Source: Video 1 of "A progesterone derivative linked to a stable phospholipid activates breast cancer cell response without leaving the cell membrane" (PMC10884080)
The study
The authors made CRG047, a progesterone derivative joined by a polyethylene glycol linker to an ether-linked phospholipid that carries the dye Nile Red. They test how it behaves in artificial lipid vesicles and in T47D human breast cancer cells, and how the cells respond to it.

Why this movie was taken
It follows the probe in living T47D cells incubated with 10 nM CRG047 in PBS for 30 min. Imaging is by total internal reflection fluorescence (TIRF), which mainly excites dye close to the glass surface, with a 100x objective, a 561 nm laser and an EM-CCD camera. Red is Nile Red on CRG047; no other marker is described. Single panel, with no clock, label or scale bar in the frames seen. The methods give 15 ms per frame and a 160 nm camera pixel (about 41 µm across if the movie was not resized). Many frames in the file are repeats, so real timing is unsure.

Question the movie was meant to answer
Where is the probe's fluorescence seen in living cells, and how does it behave over time?

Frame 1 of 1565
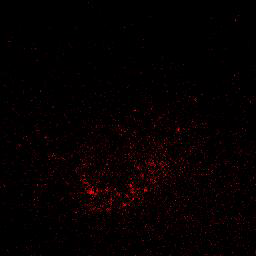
T47D breast cancer cells carry abundant nuclear progesterone receptor, and progesterone can also act through receptors at the plasma membrane. Free progesterone diffuses across that membrane easily. CRG047 ties the steroid through a flexible polyethylene glycol linker to an ether phospholipid, whose hydrophobic tail should insert into the bilayer and probably hold the hormone near the cell surface. Nile Red fluoresces weakly in water and strongly in lipid, so its signal mainly reports probe that has entered a membrane or another hydrophobic site. Because TIRF excites roughly the first 100–200 nm above the glass, the movie tests whether the probe sits in or near the basal membrane, and whether it stays put, diffuses, clusters or disappears.

After incubation with 10 nM probe, the cells already hold some CRG047 near the glass, but unevenly: a patchy arc contains a few brighter foci against weak, scattered signal, and most of the field is nearly dark. The patch probably marks part of a cell's adherent underside. The foci could be probe clusters, membrane folds, closer contacts with the glass, or endocytic vesicles just beneath the membrane; one frame cannot separate these. No cell outline or nucleus is visible, and the finest speckle is too close to noise and compression to count as single molecules.

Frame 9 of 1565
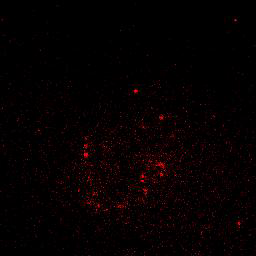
CRG047 is changing its pattern quickly at the cell's underside, while the area that holds it stays roughly the same. The curved band keeps lighting up around a darker interior, but most individual foci do not last: the brightest cluster at its left end disperses, and new compact spots appear along the left and right arms and beyond the band. This turnover weakens the idea that most foci are membrane folds, stable adhesion sites or slow vesicles, which should persist over so few frames.

Sparse probe at 10 nM could give this picture if single molecules or small clusters enter the membrane and light up, diffuse laterally, then leave, blink or bleach. Labelled phospholipids in other cells' plasma membranes diffuse at about 0.3–0.45 µm²/s [PMC4265843], or roughly 0.15 µm per 15 ms and about 0.4 µm over eight separate exposures. That is close to the spacing of neighbouring foci in the band, so spots cannot be safely linked into tracks across this interval. One faint spot far from the band keeps its place, probably probe stuck to the glass. The band may be the rim of the cell's contact area, but no membrane marker confirms this.

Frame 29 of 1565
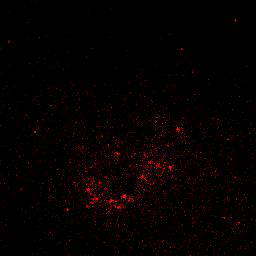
CRG047 keeps turning over within the same preferred zone at the cell's underside. Foci thin out along the curved band, then recur, often along its lower edge, where many now crowd together; this is within the band's usual fluctuation, so it does not show net accumulation. The darker interior also persists, so some lasting cell feature probably biases where probe appears: membrane closer to the glass, or membranes that hold more of it.

Three faint spots outside the band, one of them newly arrived, keep their places through much of the interval, probably as probe stuck to glass. Because they outlast most foci in the band, bleaching alone is a less likely cause of the turnover, and lateral movement or exit more likely. However, stuck aggregates may simply carry more dye, and a bright spot above the band did fade.

Weak signal extends beyond the band, so my suggestion that it is the contact rim is less secure; internal membranes close to the glass remain possible.

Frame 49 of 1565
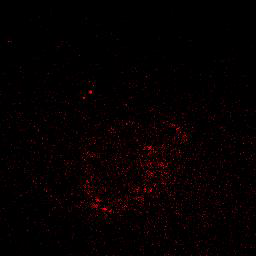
CRG047 still visits the same part of the cell's underside, but its compact foci give way to weaker, more diffuse signal and only partly recover: the left arm brightens again late in the interval, then its lower end and the right arm. This is no larger than earlier fluctuations, so it does not show net probe loss.

Signal also appears briefly along the upper side of the darker interior, so the band may be part of an incomplete ring. That would fit a contact rim or membranes around an excluded region such as the nucleus, though TIRF should barely reach a nucleus. At the band's upper right end, foci recur close to one place, perhaps a site of repeated entry or brief trapping.

Outside the band, several fixed spots vanish at different times, as bleaching, blinking or detachment would produce, while the far-left one fades and returns. My earlier argument against bleaching is therefore weaker, although new foci still require fresh probe arriving or dark dye recovering.

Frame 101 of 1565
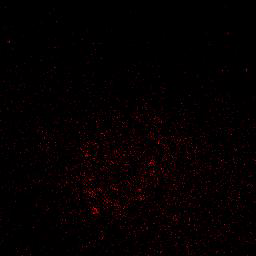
CRG047 keeps exchanging within the same zone, but it now also marks at least one longer-lived site in the cell. On the inner side of the right arm, a compact focus reappears at nearly the same place in the second half of the interval while neighbouring foci change, and it is still faintly there now. Those changes around it mean repeated movie frames alone cannot explain it. My early view that turnover argues against stable structures therefore applies to most foci, not all: this site could be a membrane fold, a docked vesicle, a slow cluster or a spot that repeatedly traps probe.

The lower edge also relights again and again as foci spread along it, fade and return, consistent with a lasting cell feature favouring signal there. The band is now dim and diffuse, but it was bright shortly before, so this does not establish net loss. Outside it, the bright pair above vanished early, while the far-left spot disappeared and returned at its old position, fitting blinking by probe probably stuck to glass.

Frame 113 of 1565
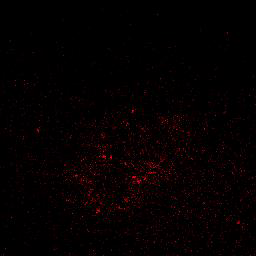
CRG047 keeps redistributing within the same zone, but at a lower level than before: the dimming that ended the last interval has not recovered, and the band's mean signal stays about a quarter below that of the first hundred frames. Twelve frames are too few to tell lasting loss from a longer low. A tight cluster flares on the lower edge and is gone soon after, the signal turns diffuse, then the right arm lights up, and now bright foci line its inner side and the opposite inner margin. Weak signal spreads across part of the darker interior midway, then a dark gap is clear again, so this region is probably low in probe or farther from the glass, rather than sealed off.

The longer-lived right-arm focus from my last note disappears, and only broader signal returns there. That weakens the docked-vesicle or slow-cluster reading and favours a spot that probe revisits or briefly stays at. Foci also recur close to one place at the lower left end, as expected if membrane properties or glass contact repeatedly favour signal there.

Outside the band, one faint spot persists, while the far-left spot and a brighter one on the right vanish, fitting stuck probe that blinks, bleaches or detaches.

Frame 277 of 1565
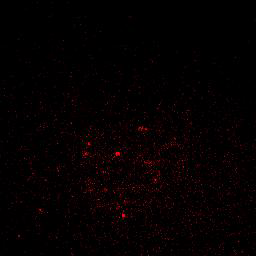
CRG047 continues to turn over quickly at the cell's underside, around a mean level that is steady within this interval but still about a quarter below that of the first hundred frames. Bright clusters form along the lower edge, fade to diffuse signal, then return lower left and at the bottom. Most foci cannot be followed, while the zone itself endures, as expected for mobile or transient probe in membrane regions that differ in composition or distance from the glass.

One focus behaves differently: late in the interval, on the inner side of the lower-left band, it holds its place for about 28 frames while its neighbours come and go. This points to local trapping, a slow cluster or a docked vesicle among the mobile probe.

A compact, bright focus also sits inside the usually darker interior now, at the place where one appeared about nine frames earlier, with none detected in between. This supports my view that the region is not sealed off: some probe-holding membrane there must lie within TIRF reach, and the same site was revisited or its dye blinked. Signal recurs at nearly one place on the upper left side too, though chance overlap is possible.

Outside the band, two spots stay fixed for much of the interval before vanishing separately, as stuck probe would when it bleaches, blinks or detaches.

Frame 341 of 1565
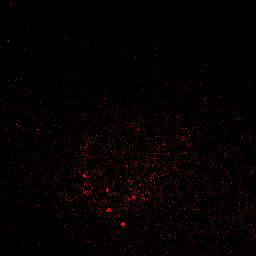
CRG047 keeps exchanging at the cell's underside with no clear net gain or loss, but its foci return to one oblique stretch between the bottom and the right arm. A row forms there, dissolves into diffuse signal, then forms again along nearly the same line; later, weaker signal and a focus still fall on it. Individual foci cannot be linked across the gap, so the line itself, rather than a stable set of clusters, is the lasting feature. It could be a contact edge, a membrane fold or ridge, or membrane that takes up probe better.

A compact focus at the bottom outlasts changes around it before vanishing. Another appears about 1 µm beyond it and brightens in place, suggesting brief trapping, slow clusters or probe stuck to glass. The interior focus from my last note vanishes early, so a long-lived docked vesicle is less likely, though bleaching could also remove it. Outside the zone, a faint spot at the upper left holds its place late on, probably as stuck probe.

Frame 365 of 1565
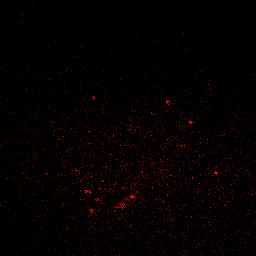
CRG047 keeps exchanging at the cell's underside, but several foci now hold or regain their places while probe around them changes, favouring local confinement over purely free diffusion. A lower-left focus turns very bright midway, persists and then weakens; just below it, another fades and returns at almost the same position. A smaller focus on the left inner side of the dark region stays within about 0.3 µm before fading. In fluid membrane, single free lipids should wander farther, so these are probably briefly trapped probe, slow clusters or vesicles near the glass, though repeated movie frames may prolong their apparent lifetimes.

The oblique line along the lower edge forms clusters, blurs and sharpens again, strengthening the case for a lasting membrane feature there.

The bottom focus beyond the band holds still, then vanishes. Late on, separate foci light up around the upper and right outskirts, one brightening in place. They could be glass-bound probe or probe in outlying membrane, and do not yet show outward spreading.

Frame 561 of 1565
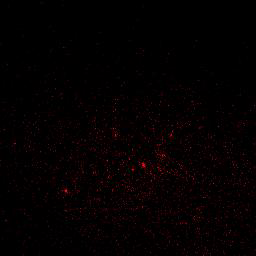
CRG047 keeps exchanging within the same zone at the cell's underside, but the pool that lights up is shrinking. The band's signal falls during this interval and now averages nearly 40% below that of the first hundred frames, with about half as many foci at a time as at the start. The weak haze beyond the band's lower right side barely changes and the foci are as sharp as before, so fading illumination or loss of focus would not explain it. Bleaching, probe leaving the membrane, or movement out of TIRF reach could.

Replacement has not stopped: after a phase with few compact foci, a chain of bright foci lights up from the lower edge to the right arm before most vanish again. Probe must have arrived, returned from a dark state, or come back within TIRF reach, though not fast enough to restore the earlier level.

The oblique lower-edge line brightens midway, stays faintly traceable as signal falls, and then reappears within this longer chain. That supports a lasting membrane feature that may continue into the right arm. The present bright focus lies on the arm's inner side and cannot be securely matched to an earlier one.

The outlying foci from my last note vanished early, so they were not the start of outward spreading. A bright far-left focus appears and then disappears, perhaps as transiently glass-bound probe.

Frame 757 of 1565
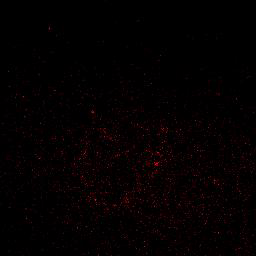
CRG047 keeps exchanging at the cell's underside, and the lower-left side of the zone now stands out as a place that holds probe. After a short row of foci forms there and breaks up, one focus keeps its place for about 28 frames, disappears, and about 50 frames later a focus returns at the same spot, to within about 0.3 µm, for some 15 frames more. A site that repeatedly traps probe would do this; so would a vesicle or cluster that stays put but blinks or moves in and out of TIRF reach.

Foci also appear within the usually dark interior, again showing that it is not sealed off. When most compact foci fade, diffuse signal still traces the oblique lower edge and right arm. Weak signal now borders the interior on most sides, supporting the ring idea without identifying a membrane.

Isolated spots beyond the zone light up at different places and vanish, as brief binding to glass or membrane would produce.

The loss continues: the band's mean signal is now about 45% below that of the first hundred frames. Individual lows do recover, but each recovery starts from a lower average, so fresh probe or dye returning from a dark state only partly replaces what is lost.

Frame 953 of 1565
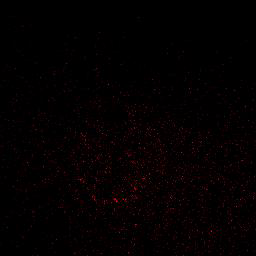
CRG047 still exchanges within the same zone, and the brief low that ended the last interval lifts, but the slower loss goes on. Foci soon return at the lower left, bottom and right arm, give way to mostly diffuse signal late on, then brighten along the lower edge again. Probe must therefore still be arriving, recovering from a dark state or moving back within TIRF reach. Even so, the band's mean signal drops by about a fifth over the interval, to an average roughly half that of the first hundred frames, so replacement does not keep up with bleaching, release or removal.

The lower-left side keeps attracting signal, but its foci are scattered over more than 1 µm, with only one pair within about 0.5 µm. This suggests a favoured stretch of membrane more than a single trapping site or lasting vesicle. The oblique line from bottom to right arm also reappears, again pointing to a persistent cell feature.

A bright focus flashes on the upper side and is gone by the next sampled time, consistent with brief binding, clustering or blinking. At the far upper left, a spot holds its place for about half the interval before disappearing, as glass-stuck probe would.

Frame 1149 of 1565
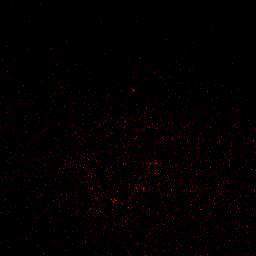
CRG047 keeps exchanging within the same zone at the cell's underside, again passing from scattered foci to a brief recovery and back to a low, around a mean that is now nearly 60% below that of the first hundred frames. After signal turns mostly diffuse around one bright right-arm focus, the lower edge lights up as a curved chain reaching toward that arm. Later, after another diffuse phase, a tighter cluster lights up along the lower edge and fades. Nothing links the two, so they are better read as separate arrivals than as foci gathering. Probe still arrives, leaves a dark state or re-enters TIRF reach, but in smaller numbers.

The bright right-arm focus is followed by another about 1.5 µm away. Lateral movement of one cluster could explain this, but so could separate arrivals on the same membrane feature. By contrast, a lower-edge focus brightens within about 0.3 µm of an earlier weak one, and faint signal now lies near a focus that opened the interval. This fits local trapping or revisiting better than one lasting vesicle.

Two spots below the zone vanish, and one now appears above it, probably as brief binding to glass or outlying membrane.

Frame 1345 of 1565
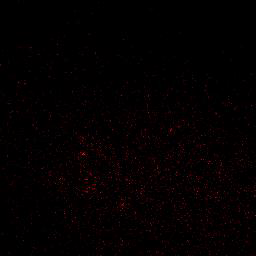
CRG047 keeps exchanging at the cell's underside, and its foci again return to the oblique stretch from the bottom to the right arm. The chain opening the interval breaks up, a cluster forms partway along it, and then signal turns mostly diffuse. Later a very bright focus lights up at the bottom, with a row running from it toward the right arm. Because the line returns while individual foci do not, a lasting membrane feature remains the better reading.

Single images now hold too few foci to outline the darker interior, but signal added up over the interval still forms the same ring around it. The ring reading therefore holds, and the membrane or contact that favours probe has not moved appreciably.

Lower-left foci before and during the diffuse phase lie about 1 µm apart, as do two on the upper left, fitting revisits to a favoured stretch rather than one fixed trap. Signal then shifts to the left side, but this could be chance exchange.

The spot above the zone vanishes. Later a far-left spot holds its place for about 16 frames and one beyond the right arm for about 30, longer than nearly all foci in the zone, as glass-bound probe would. The slow loss continues: the band's mean signal is about 60% below that of the first hundred frames, even though bright foci still return after each low.

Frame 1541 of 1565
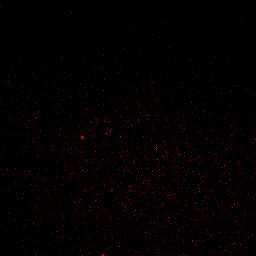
CRG047 keeps exchanging at the cell's underside, and the leftward shift I noted last time proves temporary. A left-arm focus holds its place for about ten frames early on, then bright foci appear on both sides of the bottom; the one beyond the lower right edge stays put for some 25 frames, as glass-bound or trapped probe would. The signal falls to weak, scattered probe, but late in the interval a bright row lights up once more along the oblique stretch from the bottom to the right arm, about 40 frames before the end, and is gone in the next sampled frame. The feature that favours probe there is thus still in place.

The present upper-left focus lies about 0.3 µm from a weak spot that opened the interval. Because the upper-left signal is mostly diffuse or elsewhere in between, revisiting fits better than one lasting vesicle, though chance overlap remains possible.

Band signal now averages about 65% below that of the first hundred frames, with about six foci at a time instead of nearly thirty, so the cell's underside has clearly lost visible probe. Signal added up over the interval still forms the same ring. A favoured zone that outlasts its foci fits mobile or briefly bound probe in or near the basal membrane. Without a membrane or receptor marker, neither its exact compartment nor receptor binding is shown.

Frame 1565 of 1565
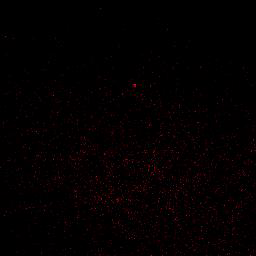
CRG047 keeps exchanging at the cell's underside until the movie ends, mostly as weak, diffuse signal. The upper-left focus from my last note fades, is back at its place a few frames later while probe around it has changed, then vanishes, as a blinking or briefly revisited site would. Several bright foci appear across the left and centre of the zone, so probe was still arriving or recovering from a dark state. One, on the left, is followed by a dimmer focus about 0.4 µm away and, after a gap, by another about 1 µm off. Brief trapping followed by new arrivals on a favoured stretch could produce this, as could one slowly moving cluster.

The final bright focus lights up above the main zone, leaving only diffuse signal within it. It is probably glass-bound probe or probe in outlying membrane, since nothing shows it moving there. The lower-edge chain does not re-form in these last frames, which are too few for its absence to mean much.

The band ends at about a third of the signal it had over the first hundred frames. Bleaching is a likely cause, with release or uptake of probe as alternatives; whichever it is, fresh arrivals did not make up for it.

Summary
CRG047's phospholipid tail should insert into membrane, where Nile Red brightens, leaving progesterone tethered by the flexible linker. TIRF reports only probe near the glass, so foci can disappear by diffusion, unbinding, bleaching, blinking or moving out of range.

Probe lights a curved band from frame 1, probably part of a T47D cell's underside. Added up over many frames, the band is a ring roughly 10–13 µm across, strongest along its lower edge and right arm, around a dimmer interior, and it stays essentially in place to the end. Most foci within it are brief: only about a third of bright ones have a focus within 0.5 µm three frames later, and part of that is chance. A few hold still for longer (about 28 frames late in 113–277 and again in 561–757). An oblique lower-edge row repeatedly breaks up and lights again, as late as frame 1501.

Visible probe is lost steadily. The band's mean signal falls to about a third of its early level and foci drop from nearly thirty to about six at a time, while the remaining detected foci are as sharp and bright as before and the haze beyond the ring hardly changes. That fits fewer emitting probes, rather than defocus or fading illumination. Brief recoveries (before frames 561, 953 and 1345) ride on this decline. At 15 ms per frame the file would span about 23 s; images three frames apart always differ, so at least about 8 s of exposures are present, but true times remain unsure.

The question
The movie answers this partly. CRG047 fluorescence appears near the glass, concentrated in a fixed ring-shaped zone that probably belongs to a cell's underside, with scattered foci outside it (365, 1565). Over time most foci are brief, the zone outlasts them, a few sites hold or regain signal, and the total fades. This fits mobile or transiently bound probe in or near the basal membrane. Bleaching is the likeliest cause of the fading, but release, or uptake beyond TIRF reach, is not excluded. New foci show some arrival or recovery from dark states, too slow to balance the loss.

It does not show plasma membrane specifically, because no outline or membrane marker separates it from vesicles or other membranes near the glass. The ring could be the rim of a contact area or membranes around an excluded, nucleus-sized region. Lateral diffusion cannot be measured without secure tracks, and receptor binding and the cell's response are not tested.

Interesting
1. The ring, including its oblique lower-right stretch, is rebuilt from changing foci throughout (for example frames 29, 341, 365, 529, 1501). It could be a contact edge, membrane fold or lipid environment that favours probe. I am confident it persists, unsure why. Test: image a uniform membrane dye and glass contact by interference reflection alongside CRG047.

2. Bright foci return within about 0.3 µm of earlier ones roughly twice as often as expected if their positions were blurred by half a micrometre: the right-arm focus at frame 101 lies on one at frame 1, and a lower-left site holds a focus twice between frames 619 and 712. This could reflect trapping, slow clusters, fine membrane shape or receptor binding. I am moderately sure the recurrence is real, unsure of its cause. Test: track single molecules without repeated frames, comparing a probe lacking progesterone, excess free progesterone, and receptor knockdown.

3. The ring fades although probe keeps arriving. If exchange with the solution were fast, fresh probe should largely replace bleached probe, as exchangeable membrane dyes do [PMC8651516]; steady fading may mean that the membrane retains much of it, or that little free probe remains. Confidence is low on the cause. Test: pause illumination and see whether signal recovers, and vary laser power and probe concentration.

4. Some isolated foci outside the zone hold still for 10–30 frames, then vanish. Glass-stuck probe is likely, outlying membrane possible; confidence is moderate. Test: image cell-free coated glass with 10 nM probe, then cells with a membrane marker.

